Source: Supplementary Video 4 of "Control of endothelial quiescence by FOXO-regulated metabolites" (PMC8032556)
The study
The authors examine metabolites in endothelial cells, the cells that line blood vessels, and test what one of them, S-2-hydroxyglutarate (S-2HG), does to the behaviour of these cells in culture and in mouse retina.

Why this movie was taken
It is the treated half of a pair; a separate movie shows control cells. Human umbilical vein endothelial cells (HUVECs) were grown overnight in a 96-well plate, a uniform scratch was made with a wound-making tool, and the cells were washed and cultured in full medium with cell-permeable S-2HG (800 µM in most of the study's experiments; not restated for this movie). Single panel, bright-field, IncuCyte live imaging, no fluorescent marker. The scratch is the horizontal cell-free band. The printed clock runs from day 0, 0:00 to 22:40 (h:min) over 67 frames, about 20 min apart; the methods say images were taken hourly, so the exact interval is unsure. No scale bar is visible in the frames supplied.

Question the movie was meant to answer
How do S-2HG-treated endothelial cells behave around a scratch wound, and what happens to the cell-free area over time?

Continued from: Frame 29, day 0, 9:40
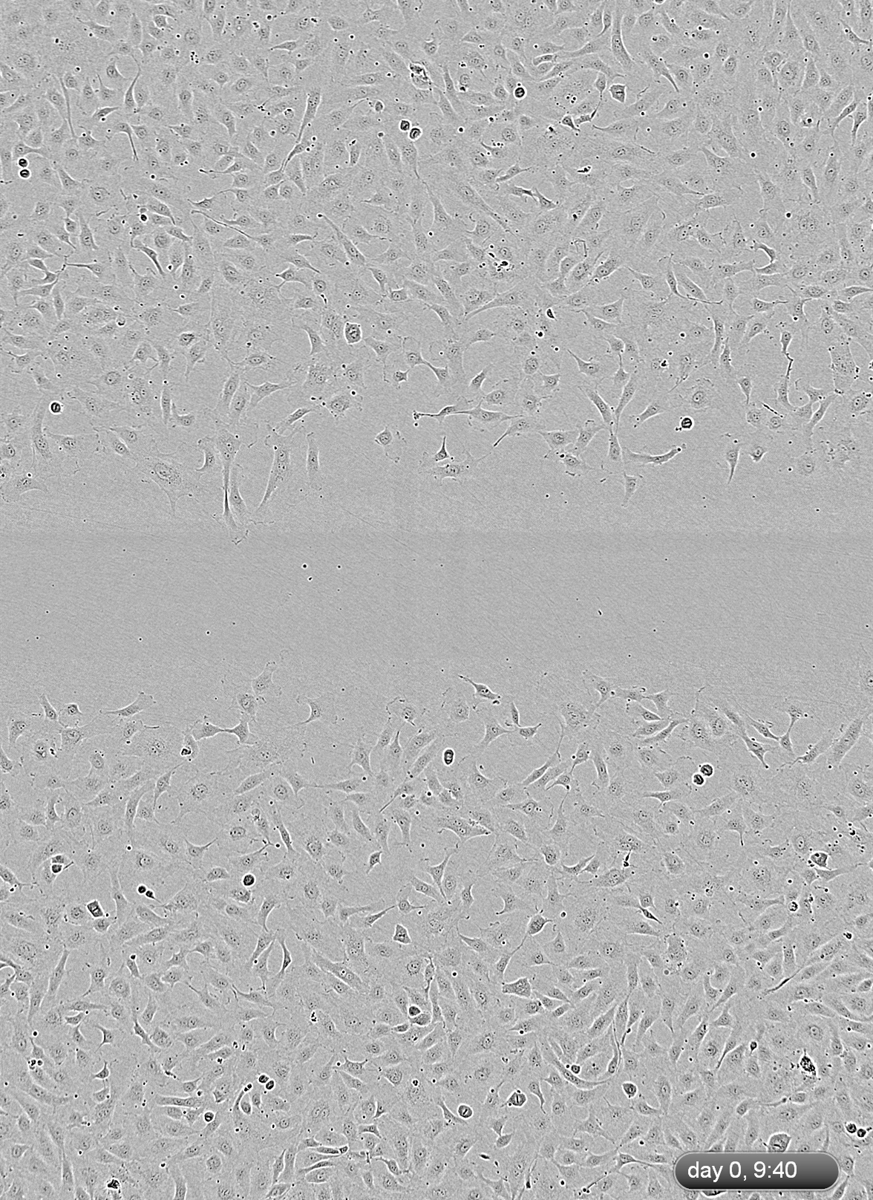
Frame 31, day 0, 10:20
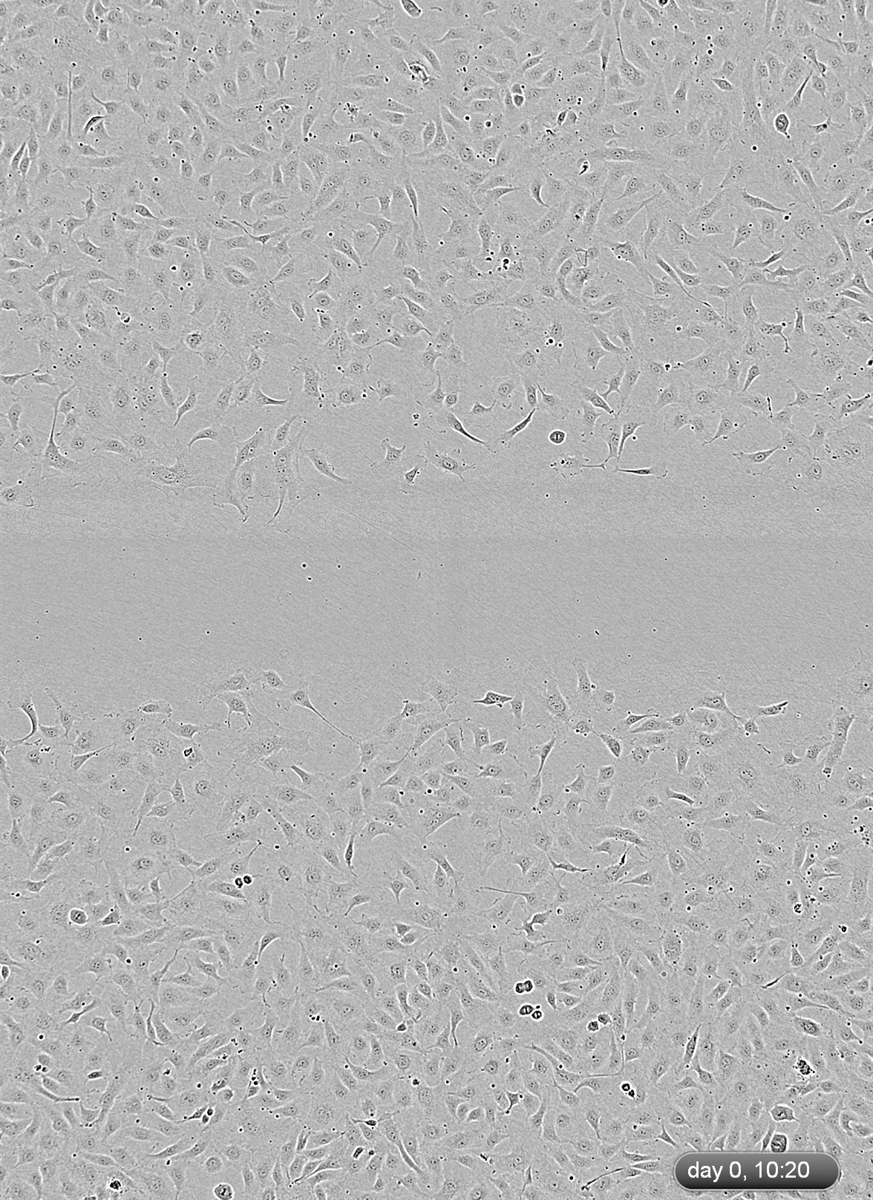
The possible finger at the upper edge does not become a lasting collective front. Its cells stretch thin processes farther into the gap at 10:00, then are shorter and broader by 10:20, with their tips slightly behind the 9:40 position. Synchronous extension is therefore not enough. Contraction probably pulls the fronts back before new adhesions mature, and no followers fill in behind. At the lower edge, one cell turns obliquely into the wound and advances about half a body length, trailing a long tail. Another becomes upright, while two others lie parallel to the margin, so the gap changes little over this interval.

Division stays active. Deep in the lower sheet, four contracted or rounded cells near one another become pairs by 10:20, probably by coincidence of timing. A rounded upper-edge cell is a pair at 10:00 and no longer rounded by 10:20, while its rounded neighbour, probably mitotic, stays put. The band is now about half its starting width, whereas the paired control has lost nearly four-fifths by the same clock time. Mitotic rounding is similar in the two so far, but cells within the treated sheets shift only about a fifth of a body length per 20 min, against about a third in the control. The shortfall at this stage therefore looks like slower migration rather than blocked division.

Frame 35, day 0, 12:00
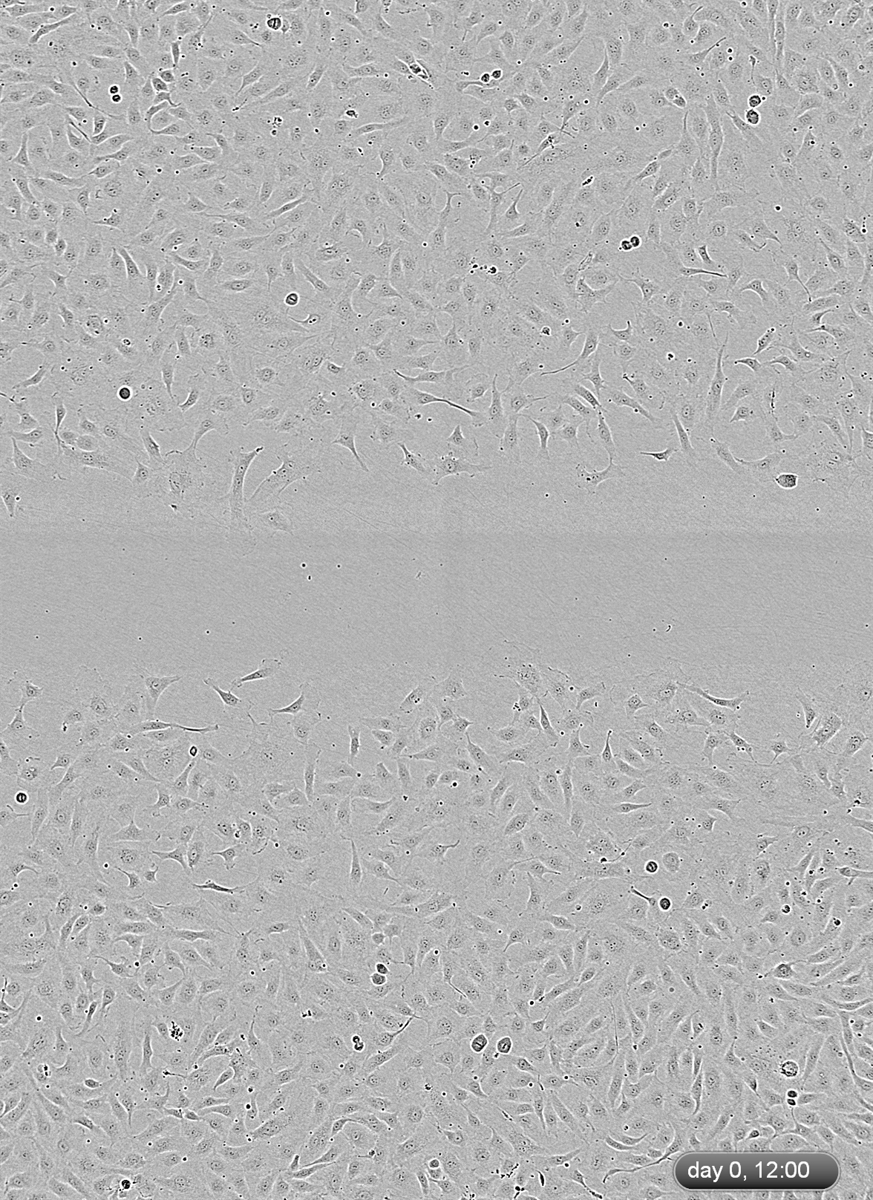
Division at the wound margin now supplies fresh edge cells, but this still does little to advance the endothelial front. On the lower edge, a dark, pronged cell rounds within 20 minutes and shows a dark bar by 10:40. It is a pair by 11:00, and by 11:20 small cells there, probably its daughters, have spread with processes and a thin, arched margin. They have therefore restored adhesion and protrusion quickly. The rounded upper-edge cell left open at 10:20 is a pair at 10:40, so it was mitotic.

Nearby on the lower edge, a broad cell creeps forward about half a body length, whereas a slender neighbour throws a long process into the gap by 11:00 that is gone by 11:20. Broad contact with the substrate may give steadier traction than thin extensions. In the upper-edge group, the cells re-extend and one lies spread ahead by 11:20 and at 12:00, without followers filling in. Each edge now gains less than a tenth of a body length per hour, well below its pace in the first hours.

Deeper mitoses continue. The granular remnant of the cell that broke up by 9:00 swells into a vacuolated sphere by 12:00, which fits late breakdown after apoptosis rather than recovery.

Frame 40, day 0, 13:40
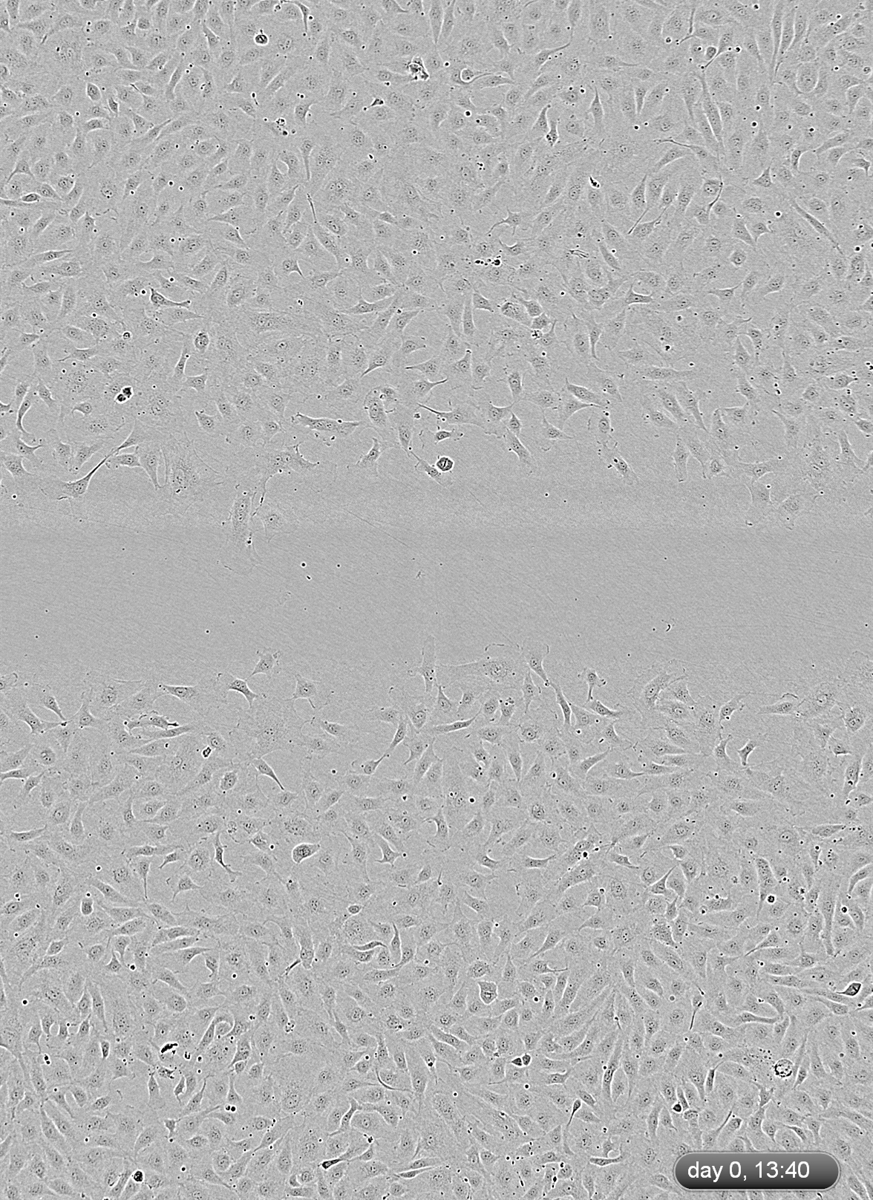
The endothelium begins to quieten. Mitotic rounding falls from roughly eight cells per frame near 11:00 to about three by 13:00, and cells within both sheets shift less between frames than before, while the control sheets stay motile. A delayed effect of S-2HG on motility and cell-cycle progress would fit this timing, though the movie cannot show the mechanism.

The remaining mitoses still run to completion at the wound margin. On the upper edge, the cell already round at 12:00 is a pair by 12:40 and flattened by 13:00. At 13:40 two spread cells, probably its daughters, lie slightly ahead of their neighbours. Another upper-edge cell contracts by 13:20 and is a dark-centred sphere by 13:40, probably entering mitosis.

The upper-edge group gains ground, its foremost cell moving up to a body length behind a broad, thin margin. This supports broad adhesion giving steadier traction, but cells behind do not fill in. The lower edge keeps changing shape with little travel, so the gap narrows only slightly.

In the lower sheet, two neighbouring metaphase-like cells become pairs by 12:20 and flatten by 12:40. One upper-sheet sphere instead stays round from 12:00 to 13:20, then looks divided or fragmented at 13:40, so delayed mitosis or death both remain possible.

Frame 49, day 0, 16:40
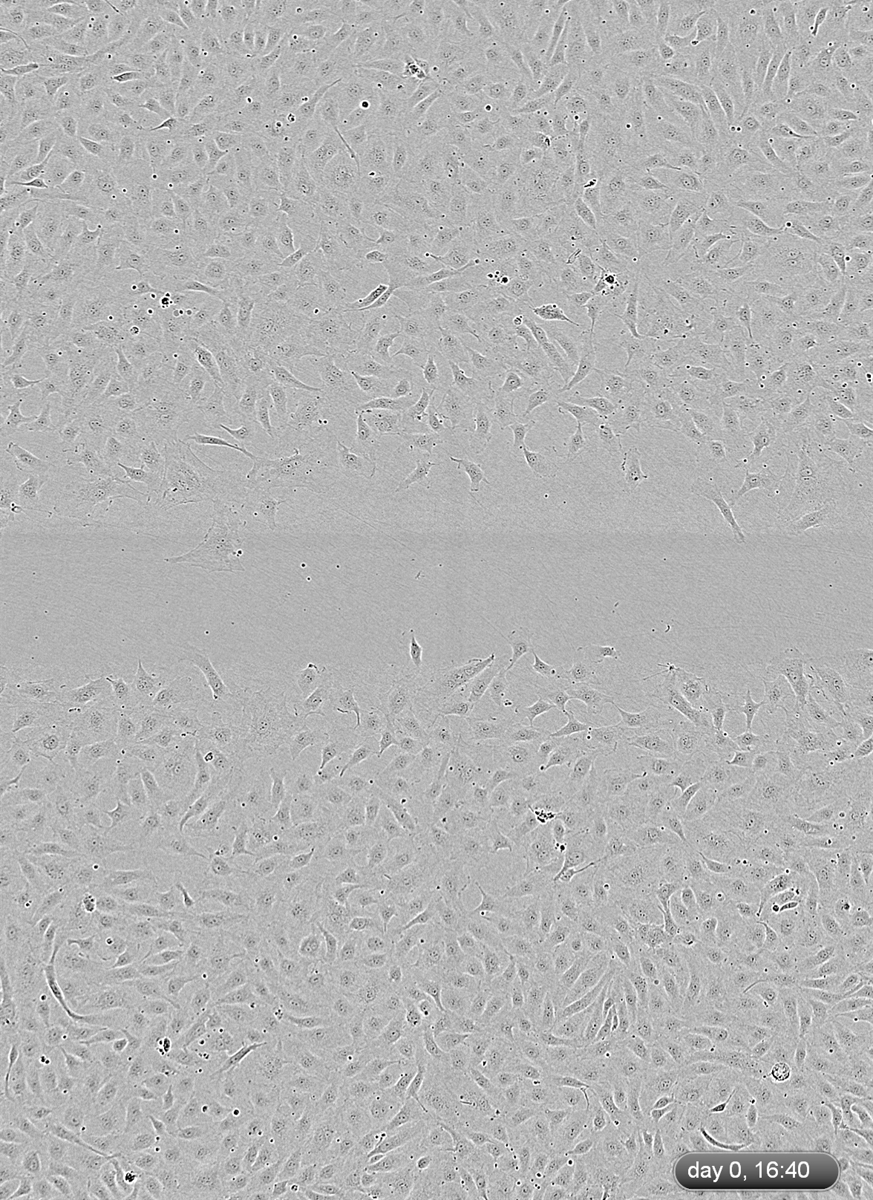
The endothelium is now quiet: division nearly stops and crawling slows while the sheets stay attached. Rounded mitotic cells fall to about one per frame by 15:00 and to almost none at 16:40, and cells in both sheets shift only about a tenth of a body length per 20 min, half their pace in the first ten hours. The control sheets, comparably crowded, move about three times as far and keep rounding up to divide, so crowding alone is an unlikely cause. A slow effect of S-2HG on the cell cycle and motility fits better, probably letting cells already committed to mitosis finish first.

The last divisions complete normally. The dark-centred upper-edge sphere is a pair at 14:00 and has re-spread by 14:40. The long-rounded upper-sheet sphere is replaced by small flat cells by 14:20, so it was probably a prolonged mitosis.

A few cells die: a dark, contracted upper-sheet cell is a granular cluster by 14:40, a lower-sheet cell becomes granular without re-spreading, and another upper-sheet cluster persists from 15:40. Such deaths are too few to explain the quiet sheets.

The foremost upper-edge cell stays broadly spread but increasingly isolated, and a spindle farther along faces the wound from 15:40 to 16:40 without lasting gain, so the gap barely narrows.

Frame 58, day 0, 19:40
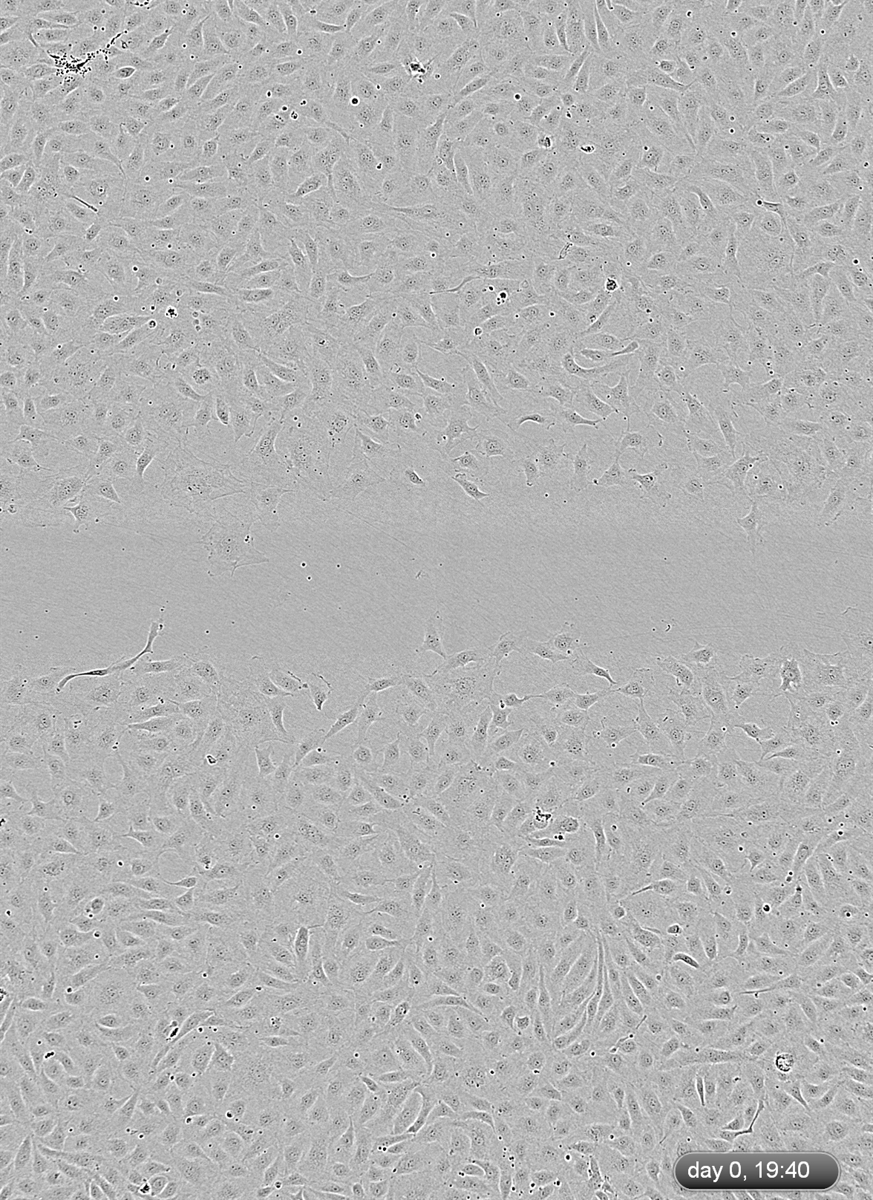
The treated endothelium has become almost static, though it stays spread and attached. Cells in the sheets now shift by less than a tenth of a body length per 20 min, several-fold less than in the control, and division is nearly absent. The one clear exception is a contracted upper-sheet cell that becomes two spheres by 17:20 and loses its roundness by 17:40, so the mitotic machinery still works in a cell that enters mitosis.

Deep in the lower sheet, a group of elongated cells already side by side at 15:40 lengthens into a fan by 18:00, converging toward its gap-facing end, and keeps that form to 19:40. Neighbour contact probably guides this alignment, so cell elongation itself is intact; the front still lacks a shared direction.

On the lower edge, one cell becomes extremely long and slender along the margin by 19:20 and bends its tip into the gap by 19:40, which suggests protrusion outrunning rear release. The broad upper-edge cell stays isolated without followers, and the gap hardly changes.

Another upper-sheet cell becomes granular by 18:40, then scatters fragments along beaded strands, probably apoptosis. The vacuole-like sphere in the lower sheet, the remnant of the cell that broke up by 9:00, persists without being cleared.

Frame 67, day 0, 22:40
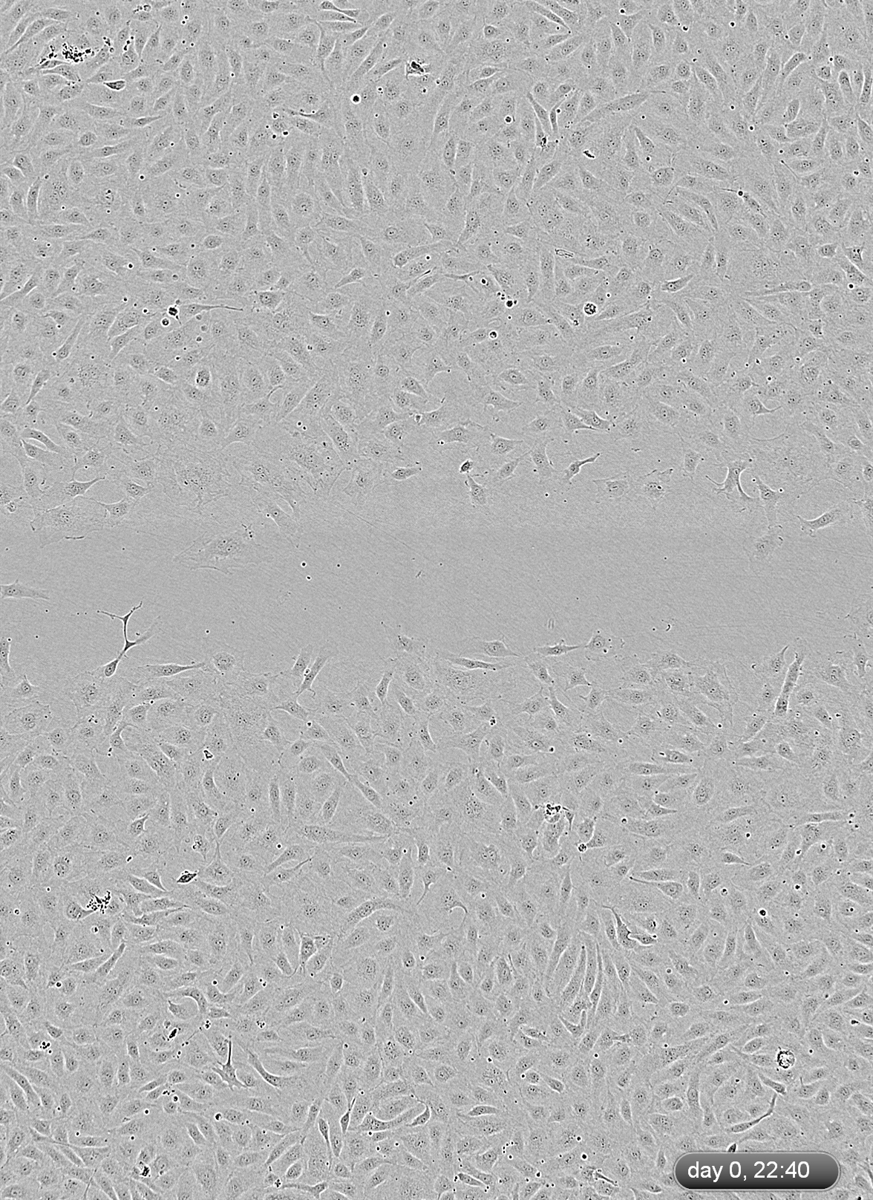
After nearly 23 hours the S-2HG-treated endothelium has moved into the wound but has not sealed it. The band, about a third of the field high at the start, is now about a ninth, so roughly two-thirds has been covered. The paired control is bridged by about 13:00 and fully covered several hours before this, so the treated wound closes far more slowly.

The sheets remain nearly still, moving at about a third of their early pace, and very few cells round up, so neither crawling nor division now adds much. Protrusion continues in single cells but collapses easily. The very slender lower-edge cell drives its tip far into the gap by 20:40, then draws it back over the next hour and is a short, forked cell by 22:40, probably because the tip adhesions could not hold against contraction. Some upper-edge cells gain modestly, while another lower-edge cell lengthens toward the gap. The once broad upper-edge cell is narrower but hardly displaced.

The deep fan persists, still separate from the front. In the lower sheet, a new granular cluster appears by 20:40 and persists, probably another apoptosis, while most cells remain spread and attached, so incomplete closure does not reflect wholesale cell loss.

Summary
Endothelial cells beside a wound normally polarise toward the space, crawl by actin protrusion and integrin traction, and stay linked by junctions while division adds cells. Here both edges advanced mainly through individual cells. By 1:00 a lower-edge cell had left its sheet; later leaders turned, withdrew or drifted back (5:40, 9:20–9:40), and no lasting multicellular front formed. The gap fell from about a third of the field at 0:00 to roughly a quarter at 3:40, a fifth at 7:00, a sixth at 10:20 and a ninth at 22:40. Each edge gained about a third of a body length per hour in the first four hours and about a tenth after 10:20. Mitosis was frequent until about 11:00, including at the margin (6:20–7:00, 10:20–11:20), where daughters re-spread. From about 12:00 the whole endothelium quietened: rounded cells became very scarce by 16:40 and cells within the sheets slowed to about a third of their early pace. Occasional granular, probably apoptotic, clusters appeared from 9:00, but most cells stayed attached.

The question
S-2HG-treated cells remain motile, divide for the first half of the movie and narrow the wound from both sides, but do not seal it by 22:40. The cell-free band loses about half its width by 10:20 and about two-thirds by the end. The paired control loses nearly four-fifths by 10:20, is bridged by about 13:00 and is covered well before its end, so closure is clearly slower with S-2HG in this pair. The treated edges lag from the first hours, and the difference widens later. Both migration and division contribute: before 10:20 mitotic rounding is similar in the two movies while treated cells move less, and after 12:00 movement and mitosis both fall only in the treated cells. One well per condition shows the difference but not its variability.

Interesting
First, closure decelerates in treated cells while the control edges keep a nearly steady pace until they meet. Sheet movement falls over the same hours, so the slowing is not confined to the edge. A delayed S-2HG response, for example through inhibited 2-oxoglutarate-dependent enzymes such as PHD2 and histone and DNA demethylases (inhibition shown in other work, PMC7618115), could explain this. I am confident of the slowing, not its cause. Washout and pre-treated wells would test it.

Second, fronts extend and turn faster than bodies travel, and leaders rarely recruit followers (2:20–5:40, 19:40–22:40). The control also sends out isolated, slender leaders, yet closes, so solitary advance is probably a feature of these cultures rather than of S-2HG; weaker traction or persistence remains a guess. Live actin, paxillin and VE-cadherin imaging, with tracked persistence against control, would separate these.

Third, rounded, dividing cells are common at 7:00–10:20 and nearly absent after 16:00, whereas the control, comparably crowded, keeps dividing to the end. Simple contact inhibition is therefore unlikely. The study's FUCCI movies point the same way: the fraction of S/G2/M nuclei falls to a few per cent within about a day and a half with S-2HG but stays well above that in the control. A block before S phase, with committed cells finishing mitosis first, would produce the delay seen here. EdU pulses with a caspase-3/7 dye in the scratch wells would test it.

